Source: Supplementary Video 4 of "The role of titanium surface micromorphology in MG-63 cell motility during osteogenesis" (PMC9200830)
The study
The authors built a tissue-on-chip mimicking the space between a dental implant and bone, using decellularised dog jaw bone, an acid-etched titanium sheet and PDMS. They compare two etched surfaces: T (H3PO4 + NaF) and C (H2SO4 + HCl). Human osteoblast-like MG-63 cells, stained with the membrane dye PKH26, are pumped through as a single-cell suspension at 9.0 µL/min and recorded by particle tracking velocimetry.

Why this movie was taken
It is a motion vector diagram of cells passing through the chip. White on black is probably the processed fluorescence image; red arrows are computed local velocity vectors (direction and relative size). Single panel. From file order it is probably supplementary file 2b, the vector version for the C surface, but the caption does not say so and T is possible. No label marks the titanium, bone or channel walls. No clock or scale bar is visible; frame interval and pixel size are not stated.

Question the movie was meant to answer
How fast and in which directions do suspended cells move near the etched titanium surface under flow?

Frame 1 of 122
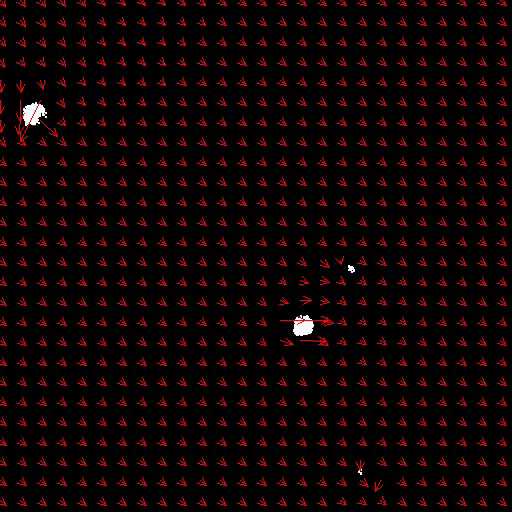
The system is a suspension of MG-63 osteoblast-like cells carried through a narrow space between acid-etched titanium and decellularised jaw bone, modelling the gap around a new implant. PKH26 sits in the lipid membrane, so it marks where a cell is but not whether it is adhering. Detached osteoblast-like cells generally round up as cortical tension takes over, and they do not crawl; drag from the pumped medium moves them, with settling and wall contact altering their paths. Lasting attachment usually requires integrins to bind proteins adsorbed on the metal, so the experiment probes the earlier step: how cells are delivered to and move near the surface.

At the start the suspension is sparse. Two compact, roughly rounded bodies of similar size are probably single unspread cells; two much smaller ones could be fragments, dye aggregates or out-of-focus cells. The long vectors at the two cells point in very different directions, one strongly across the other's path, suggesting that local flow is not uniform, perhaps because of recirculation or nearby walls. The short, nearly identical arrows where no cell is present are probably interpolated or default values, not measured flow. A single frame cannot show whether either cell touches titanium.

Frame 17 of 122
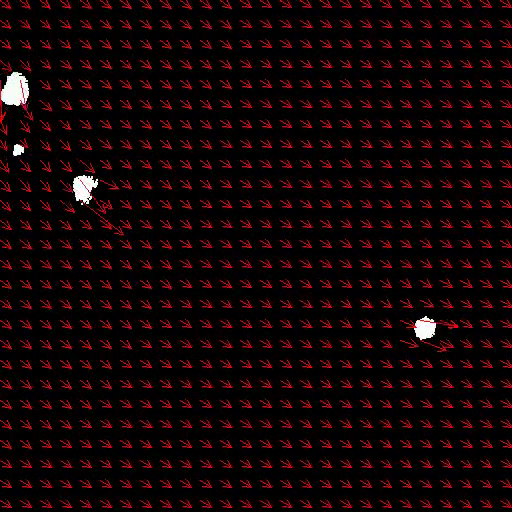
The medium is carrying the cells passively along a curving stream, and none is captured. The cell further into the field keeps a compact outline and crosses at nearly constant speed, about a third of its diameter per frame, in an almost straight line. The other first descends more slowly, then turns onto a diagonal and reaches its neighbour's speed. A larger body, perhaps a doublet, enters behind and also begins by descending, with a small particle drifting in more slowly below it. This repeated route suggests a steady bend in the flow, so my earlier suggestion of recirculation now looks unlikely.

A speck that left at nearly three times the steady cell's speed belonged to a defocused cell, as the paper's unprocessed recording of the same field (Supplementary Video 3) shows. That recording also shows a straight edge of dim solid material, titanium or bone, less than one cell diameter beside the steady cell. In pressure-driven flow, medium moves fastest away from walls, so the steady cell is probably slowed by this wall, although its depth is unknown. That does not show integrin binding, because no cell stops or spreads. The second cell's ragged outline is probably blur and thresholding, not protrusion.

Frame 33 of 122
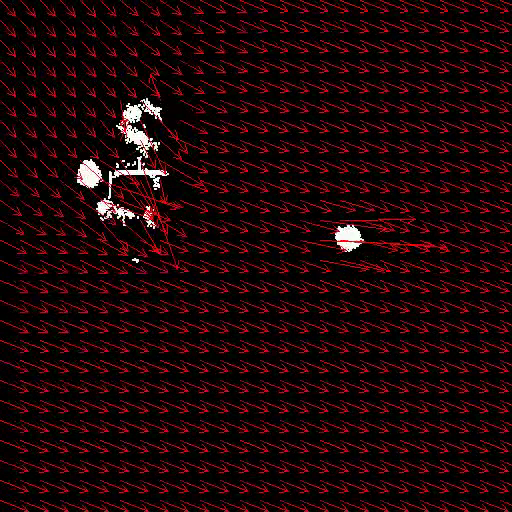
The medium keeps carrying cells round the same bend without capturing any. The second cell turns from a diagonal onto an almost level path and speeds up about two and a half times, ending nearly three times faster than the steady leader, which has left the field. It has probably moved into faster medium: it travels several cell diameters from the solid edge that the leader skirted. The body behind follows, accelerating later and less. Its outline has shrunk towards single-cell size, so a doublet now seems less likely.

Beside it, a patchy, curved object appears abruptly as the leader leaves. In the paper's unprocessed recording it is defocused cells already drifting through the gap, which become brighter on screen once the bright leader is gone. They did not arrive together at that moment. The right-angled lines are a processing artefact, not protrusions or matrix, and the conflicting vectors there are probably mistracked. Arrows also lengthen where no cells are present, so they do not show that pumping increased.

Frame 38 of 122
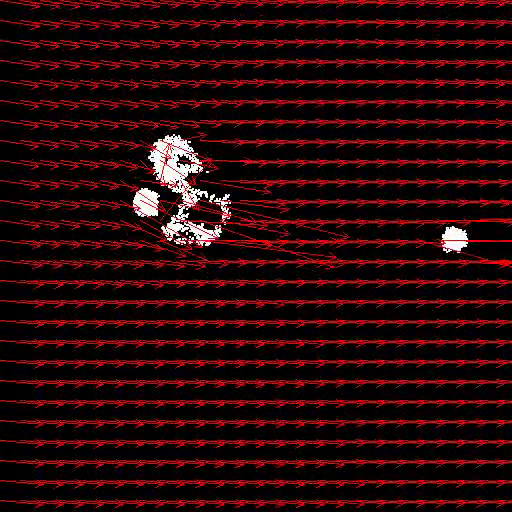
The medium is still carrying every cell passively, and the body behind now repeats its predecessor's acceleration. It turns from a diagonal toward a shallower path and gains speed to reach about four-fifths of the leader's pace. The leader holds a level path at constant speed. This repetition points to a lasting spatial pattern of flow, probably a bend feeding a faster stream, rather than changes in the cells. The longer, flatter arrows in cell-free medium are not evidence of faster pumping, because the leader did not speed up.

The patchy object travels too, its lower part advancing farther than its upper part. The paper's unprocessed recording separates it into at least two defocused cells that overlap in projection, together with part of a broad, very slowly creeping ring, so it is not one aggregate. The hollow lobes, about twice a cell's width, are therefore blurred images rather than enlarged or spread cells, and the shifting gaps are probably thresholding, not cells separating. The difference in advance reflects two bodies moving at different speeds. Nothing stops or spreads, so no attachment is visible.

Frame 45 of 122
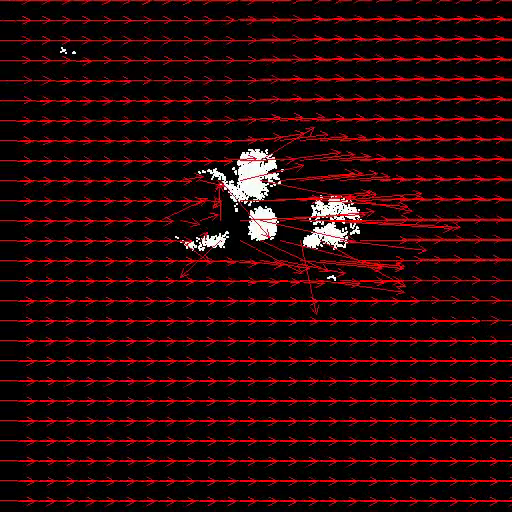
The flow carries suspended bodies at different speeds, probably because they sit at different depths or in different lanes. What looked like one patchy object has separated: its lower, leading part runs ahead at about the departed leader's pace, carrying a small compact body along its edge, while its upper part lags at little more than half that speed. These are separate defocused cells moving out of overlap in projection, not an aggregate pulled apart by shear.

The compact cell behind levels its path, accelerates to nearly the leader's speed and overtakes the upper body. Their outlines touch as it passes, but in the unprocessed recording the compact cell is in focus while the upper body is blurred, so they lie at different depths. The overlap is therefore probably not contact and cannot test cell-cell adhesion. A partial ring that emerges behind it is part of another defocused cell, overlapping a slow broad ring, not a membrane extension. The steep arrows around the group contradict these forward tracks and are probably mismatches. Every followed body keeps moving, so no capture is visible.

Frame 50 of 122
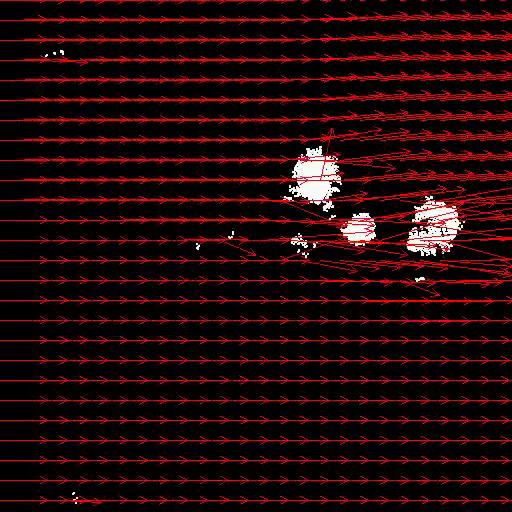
The flow has settled the bodies into two steady speeds, and the compact cell is now fully clear of the upper body it passed. It keeps its rounded outline and travels level at the same pace as the large leading body, so the gap between those two stays nearly constant, while the upper body moves steadily at about three-fifths of that speed. The earlier acceleration has ended, probably because the cell has reached the faster stream.

The two larger bodies look similar in size yet differ in speed, but both are defocused cells, so their outlines mainly report blur rather than true size. Besides depth, position across the channel could explain the difference, since the two fast bodies share a lane and the slow one lies beside it. The slow one is farther from the visible solid edge, so distance from that edge alone cannot set the pace.

The straight bars that flash briefly near the compact cell are processing artefacts, not tethers; neither cell slows. The trailing partial ring breaks up while its lower remnant nearly keeps pace, a defocused cell's rim dimming below threshold, not lysis. No followed cell stops or spreads.

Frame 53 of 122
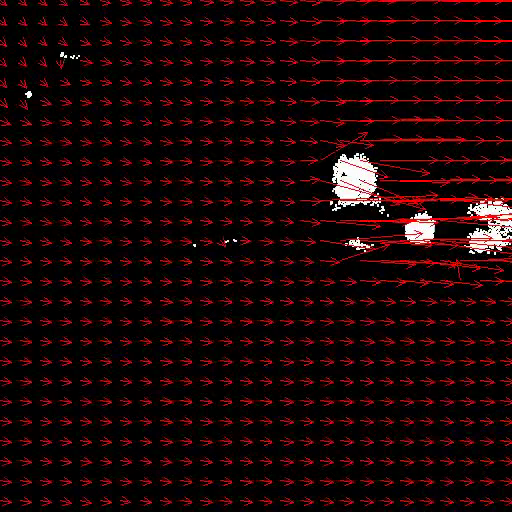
The flow holds the cells in the same two speed classes, with no sign of capture. The compact cell and the large body ahead of it advance level at one steady pace, and the faint remnant nearly matches them, while the upper body continues on a level path at about two-thirds of that speed. With its neighbours well clear, it still moves steadily slower, so contact is not what holds it back; slower local medium remains the likelier cause.

Arrows across the cell-free region shorten sharply, yet none of these cells slows, so pumping probably did not fall. The change follows a tiny particle that has entered upstream and creeps mainly downward, and its slow motion is probably being extrapolated across the field. That descent fits the entry bend seen before, though one step is weak evidence. The leading body's gap opens and closes between frames, which is threshold flicker around a blurred, dim centre, not cell division.

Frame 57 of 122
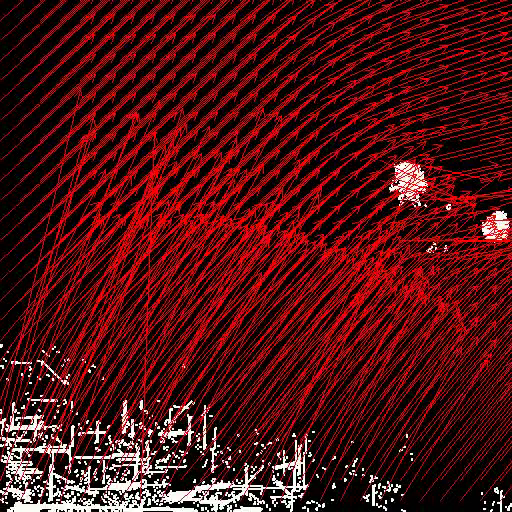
The medium keeps carrying the cells at unchanged speeds, even though the computed vectors suddenly depict a strong diagonal surge. The compact cell advances level by nearly equal steps, the faint remnant nearly keeps pace, and the upper body holds about two-thirds of that speed on a level path. The large leading body has left the field.

The surge follows a dense, speckled signal that appears along the lower upstream edge and spreads within one frame. It lies wholly within the dim solid material beyond the gap's straight edge, and the unprocessed recording shows nothing bright entering there. It is therefore probably faint texture and noise crossing the detection threshold once the large body has gone, rather than a sheet of adherent cells. Both remaining cells become smaller and pitted together, probably from altered thresholding, not membrane damage.

Before vanishing, the tiny upstream particle crept downward for two more steps, strengthening the case for an entry bend. A straight link between the upper body and the compact cell appears only briefly and slows neither. It overlies the rim of a defocused cell travelling between them, so it is not a tether.

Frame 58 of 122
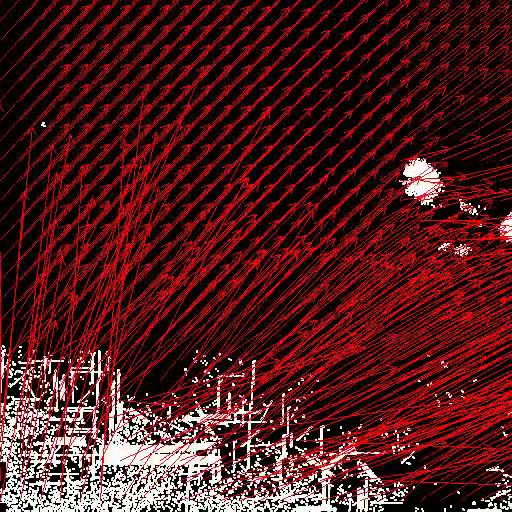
The medium keeps carrying the cells at their established speeds while the speckled signal spreads beside them. The compact cell advances level by about its usual step and begins to leave the field, the faint remnant nearly keeps pace, and the upper body again covers about two-thirds of that distance. None responds to the long diagonal vectors, which have swung shallower downstream in a single frame, so these are probably mismatches among speckles rather than a surge in flow.

The upper body refills to a fuller, more solid outline. A cell would not lose and regain membrane dye so quickly, which supports thresholding over damage for its earlier pitting.

The speckle grows denser and extends downstream, still confined to the solid material beyond the gap. In the unprocessed recording the whole background brightens in step as the bright compact cell leaves, with no cluster or bubble entering, so the image scaling probably follows the brightest cell. Neither growth nor attachment of cells can be inferred from it.

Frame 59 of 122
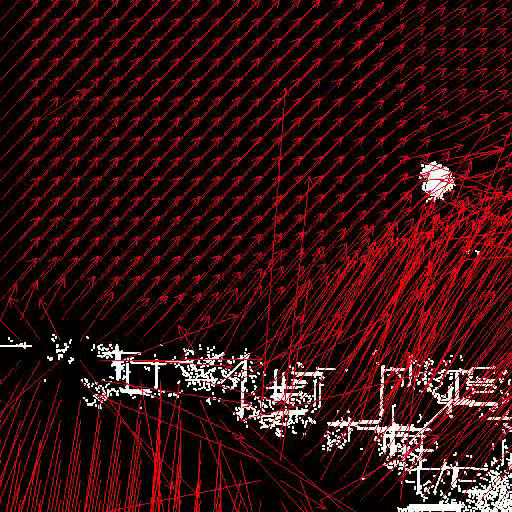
The medium carries the upper body forward by close to its usual level step, without pushing it aside, while the compact cell completes its exit and a few specks of the remnant drift on downstream. The body's smaller outline is probably another threshold effect. The suspended cells therefore show no strong flow disturbance.

The dense speckle clears from the upstream side within one frame, leaving a broken band that slopes down toward the downstream corner, where signal is still dense. Attached cells could not detach and disappear that fast, so this was never a cell layer. Its upper limit follows the straight edge between the gap and dim solid material, which the unprocessed recording shows staying in place with nothing sweeping past. The changing extent is probably a shifting threshold passing over uneven brightness in that material.

The vectors now fan in conflicting directions around the band and upstream of it, where no cell is travelling, so they are probably mismatches. No capture is visible.

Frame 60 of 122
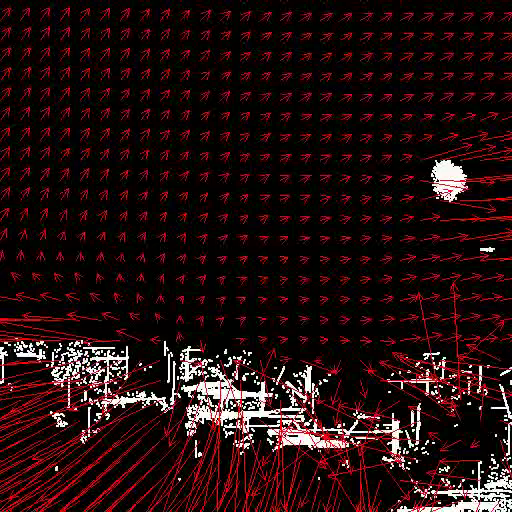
The medium carries the upper body forward by another level step, with no response to the changing signal below it. It keeps a rounded outline and fills out again, which fits threshold flicker rather than swelling. The last speck of the remnant, part of a defocused cell's rim, advances by only slightly more, but it is too small to time reliably. The longer, forward vectors around the body now agree with its travel, while those across the cell-free medium shorten and swing, some even pointing upstream. Since the body did not slow, these are probably interpolated from mismatches, not backflow.

The band refills on its upstream side while keeping roughly the same slope and place. This fits a fixed solid, titanium or bone, whose uneven faint signal hovers around threshold; its border with the gap is the straight edge in the unprocessed recording. Its streaks rearrange completely between frames, so they cannot be followed as cells, and they show no attachment.

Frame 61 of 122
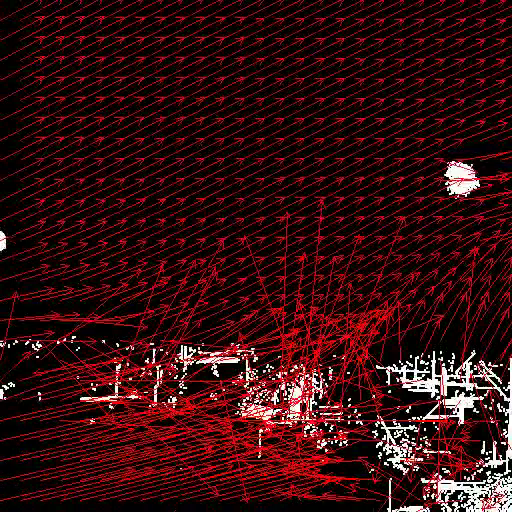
The medium carries the upper body forward by another level step of about its usual length, so the flow it experiences has not changed. It stays compact and rounded, with no stopping or spreading. The last speck of the remnant is no longer visible, having probably drifted out downstream.

A new compact signal appears at the upstream edge. It may be another cell arriving, but only part of it is in view, and one frame gives neither its size nor its speed.

Across the cell-free medium, the vectors lengthen several-fold into a uniform diagonal. The upper body neither speeds up nor turns along them, so they probably spread from false matches rather than recording a surge.

The speckled band thins upstream again, having refilled only one frame earlier, while it becomes denser downstream. This back-and-forth is faint signal from the solid beyond the gap flickering around threshold, not material travelling past. A broad, faint ring toward the downstream corner adds to it, but the unprocessed recording shows that ring creeping there since the beginning. No attachment can be read from the band.

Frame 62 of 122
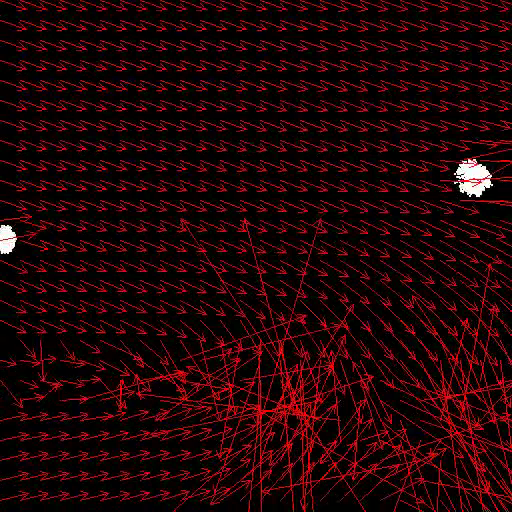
The medium keeps carrying the upper body past at its usual pace, while a second compact body is now clearly entering upstream. The newcomer's leading edge advances almost as far as the upper body does in this step, and its rounded front suggests another unspread cell. It enters nearly level, unlike the earlier arrivals that first descended, so the entry bend may not affect every path through the gap. However, one step of a partly visible cell is weak evidence.

The whole speckled band vanishes within one frame. Detachment could not clear it so completely while neighbouring bodies drift on undisturbed. In the unprocessed recording the background dims to less than half in this same frame, as the bright newcomer comes into view, while the solid edge stays in place. The image scale probably follows the brightest cell, so the faint solid has dropped below threshold. The tangled vectors left in its place probably match speckles that no longer exist, and the downward tilt across cell-free medium is probably interpolation. No capture is visible.

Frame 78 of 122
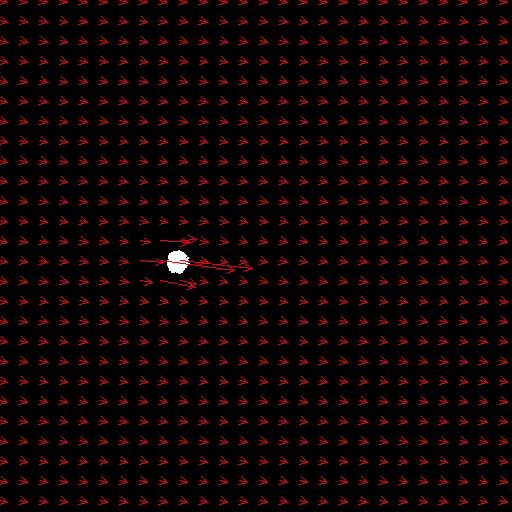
The medium carries the newcomer along a shallow version of the accelerating path the earlier cells took, which supports a lasting spatial pattern in the flow. It travels almost level at first, dips gently, then begins to flatten while nearly doubling its speed, ending slightly faster than the upper body did before leaving the field. It started at only about two-thirds of that body's pace, so my earlier one-step estimate was too high, and my doubt about the entry bend now looks weaker. Its dip takes it nearer the solid edge, from almost five cell diameters away to just under four, yet it speeds up. Moving away from that edge cannot explain the gain; a change in depth or a narrowing of the gap is more likely.

It keeps a compact, rounded outline throughout, as expected of an unspread cell, and neither pauses nor shows any sign of binding.

The speckle stays absent while this bright cell is in view, as expected if it was faint solid material below threshold. The short arrows across the empty medium now tilt as this lone cell tilts, suggesting they are extrapolated from it.

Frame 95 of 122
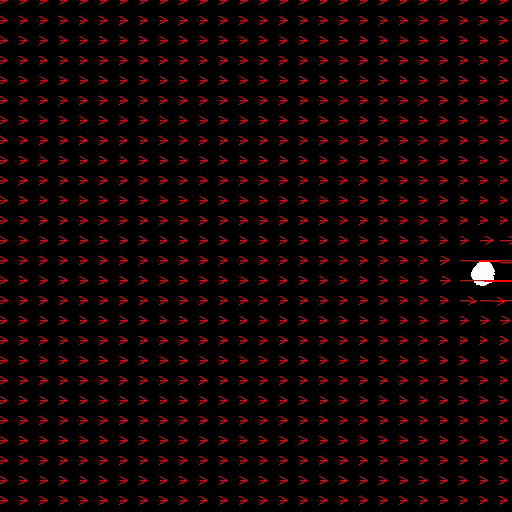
The medium has now brought the lone cell to a plateau: its acceleration fades after it gains about a fifth more speed, then it holds a nearly constant pace across about half the field. Its slight descent also ends, leaving a level path as it nears the exit. This completes the earlier cells' sequence of bend, acceleration and steady travel, strengthening the case for a fixed flow pattern. The passage probably neither widens nor narrows much along this stretch.

The even pace also bears on capture. Beads rolling on integrin bonds move in stops and starts (PMC11894259), and a cell settling toward a wall would tend to slow. This one does neither and stays rounded, so it is probably swept past without measurable adhesion. It runs more than three cell diameters from the solid edge visible in the unprocessed recording, although its height above or below other surfaces is unknown.

Arrows fan around the cell and lengthen briefly across empty medium while it travels straight and steadily, so these are probably tracking errors. A tiny speck appears upstream too briefly to identify.

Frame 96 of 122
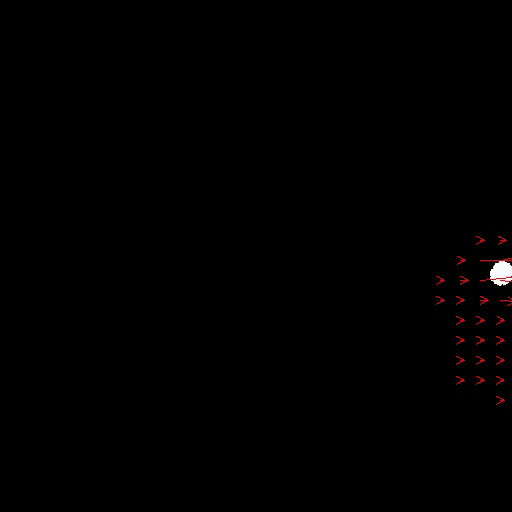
The medium carries the lone cell one more level step, by an amount that fits its plateau pace, and it now begins to leave the field. Its outline stays rounded where it is still in view, and the missing downstream edge is simply cut off by the field boundary. The cell neither slows nor turns at the exit, so there is still no sign of capture.

Vectors disappear from most of the cell-free medium in this single step, surviving only around the cell and in a patch below it. Flow could not have stopped there while the cell kept moving, so the calculation has probably lost its basis for extrapolation as its only tracer departs. This supports the earlier reading that the uniform short arrows came from this cell rather than from measured flow. Empty medium without arrows is therefore unmeasured, not stagnant. The slight tilt of the long arrows across the cell is probably an edge error, since its path stays level.

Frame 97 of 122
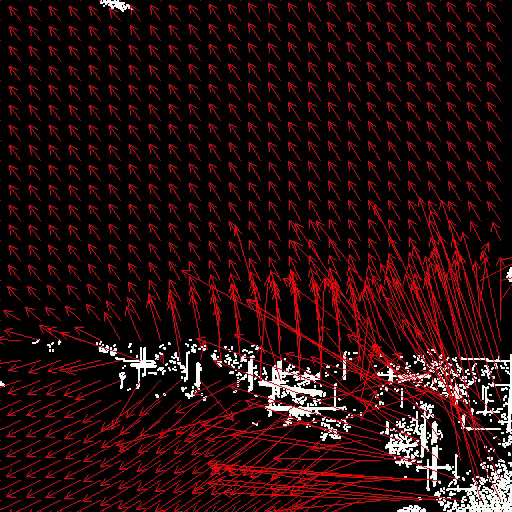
The medium carries the lone cell out on the same level path, leaving only its trailing edge in view, so it has crossed without visible capture. A fragment of another body appears at the opposite, upper border. The vectors reverse, pointing upstream and splaying away from a returning speckled band. The cell did not turn back, so these are probably false matches to newly appeared speckles rather than backflow.

The band again slopes toward the downstream corner, in nearly its earlier place. No cell layer could attach there within one frame.

The timing suggests a cause: the first burst came as the large body left the field, the band vanished as the newcomer entered, and it returns as that cell exits. The unprocessed recording supports this, because its whole background brightens about threefold in this same frame while the straight edge stays in place. The image scale probably follows the brightest cell, and without one the faint solid beyond the gap crosses threshold. Whether that solid is titanium or bone is not labelled.

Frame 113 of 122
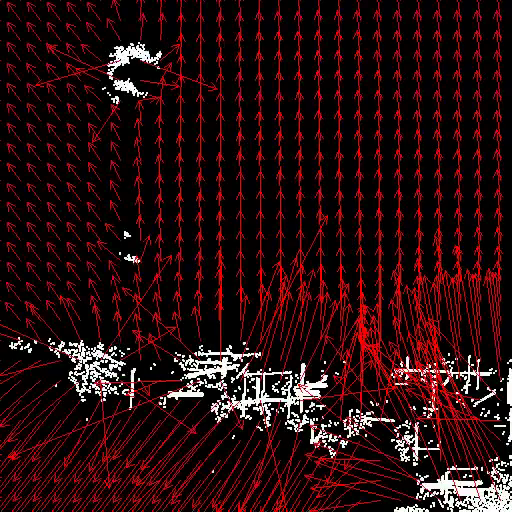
The medium is bringing another body into the gap, along the slow, descending entry route that several earlier cells took. A fragment at the upper edge becomes a broken ring and sinks about two-thirds of its own width in the last five frames, drifting only slightly downstream. In the unprocessed recording it is a single blurred cell-like body, so its hollow centre and wide rim are defocus rather than spreading. The descent supports a fixed entry bend, although settling could contribute. Some specks below it belong to a second blurred cell, already drifting downstream but mostly below threshold.

The speckled band keeps its slope and place, apart from brief dropouts in which the ring vanishes too, so those are image losses rather than detachment. Its upper limit matches the straight edge of the solid bordering the gap, whose mottled texture does not move, so the band is fixed titanium or bone rather than adherent cells. The vectors swing in every direction and now point mostly against the ring's descent, so they do not show backflow.

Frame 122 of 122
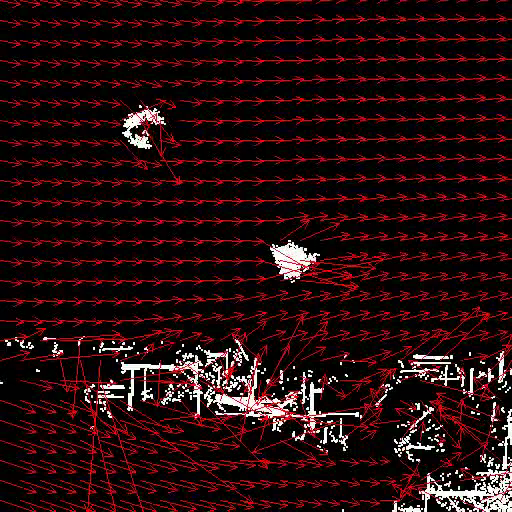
The medium ends the movie carrying two bodies along different parts of the same route. The ring keeps sinking at a nearly steady pace, more than its own width over this interval, with little downstream drift, so it is still in the slow entry limb. A compact cell travels almost level below it, at about two to three times the ring's speed. It is the cell to which the earlier specks belonged; in the unprocessed recording its blurred image tightens as it advances, probably because it moves toward the focal plane, so its sudden appearance is not dye uptake.

The speckled band persists beside it. This does not argue against the threshold idea, because the cell is still blurred and much dimmer than an in-focus one, and the background stays high. A cell-sized clump within the band stays almost in place. It coincides with part of a broad, faint ring that the unprocessed recording shows creeping there from the start, so it does not demonstrate capture.

The arrows now match the compact cell but not the descending ring, so the cell tracks remain the better velocity evidence. They show position-dependent transport without visible arrest.

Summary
Pumped medium carries detached, mostly rounded MG-63 cells through the gap as passive passengers, and local flow sets each cell's path. PKH26 shows membrane position, not adhesion. In frames 1–38, several cells descend slowly, turn and accelerate onto a nearly level path, while the first leader crosses almost straight at steady speed. By frames 45–53, bodies travel at different steady speeds, probably because they occupy different depths or lanes; the larger ones are defocused cells. A lone cell in frames 62–97 again dips gently, accelerates, holds a plateau and leaves. In frames 113–122, a ring-like, defocused body sinks slowly while a compact cell travels faster. This recurrence suggests a stable flow pattern in the gap. A speckled band appears in frames 56–61 and recurs from frame 97. The paper's unprocessed recording of the same field (Supplementary Video 3) shows that it is fixed solid material, titanium or bone, bordering the gap at a straight edge. It crosses threshold when no bright, in-focus cell sets the image scale. No tracked cell visibly stops or spreads.

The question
The movie answers this partly. Tracked cells travel mainly downstream, often descending first and then levelling (frames 1–38, 62–97, 113–122). Speeds differ between cells and along paths: one cell ends nearly three times faster than the first leader by frame 33, and a slower body keeps about two-thirds of its neighbours' pace around frames 53–58. Absolute speed cannot be calculated without a scale and frame interval. The first leader passes less than one cell diameter from the solid edge in projection, but the edge is unlabelled and cell depth is unknown, so proximity to titanium is not established. Many vectors away from cells are probably extrapolated or mismatched (frames 56–61, 96–97). One field cannot show an etching effect.

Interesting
First, the slowest level-moving cell is the leader that skirts the solid edge (frames 1–29), at about a third of the speed of cells near mid-gap. Wall drag is the likeliest cause, and slow transport could lengthen the time available to bind. Yet in frames 50–58 the slower body is farther from that edge than its faster neighbours, so depth or another wall must also matter. Depth-resolved tracking with passive beads of cell size would separate flow position from cell properties.

Second, a compact cell overtakes a slower body while their outlines touch (frames 38–50). One is in focus and the other blurred, so this is probably overlap at different depths and says little about cell–cell adhesion. Confocal imaging of true encounters, with and without calcium or cadherin-blocking antibody, would test whether suspended cells stick.

Third, the band contains a nearly stationary, cell-sized clump (frame 122). It coincides with a broad, faint ring present from the start of the unprocessed recording and creeping far more slowly than the flowing cells, so no capture during the movie is shown. It could be a defocused body near a wall or a droplet. Focusing through it, then washing, would show whether it is an adherent cell.

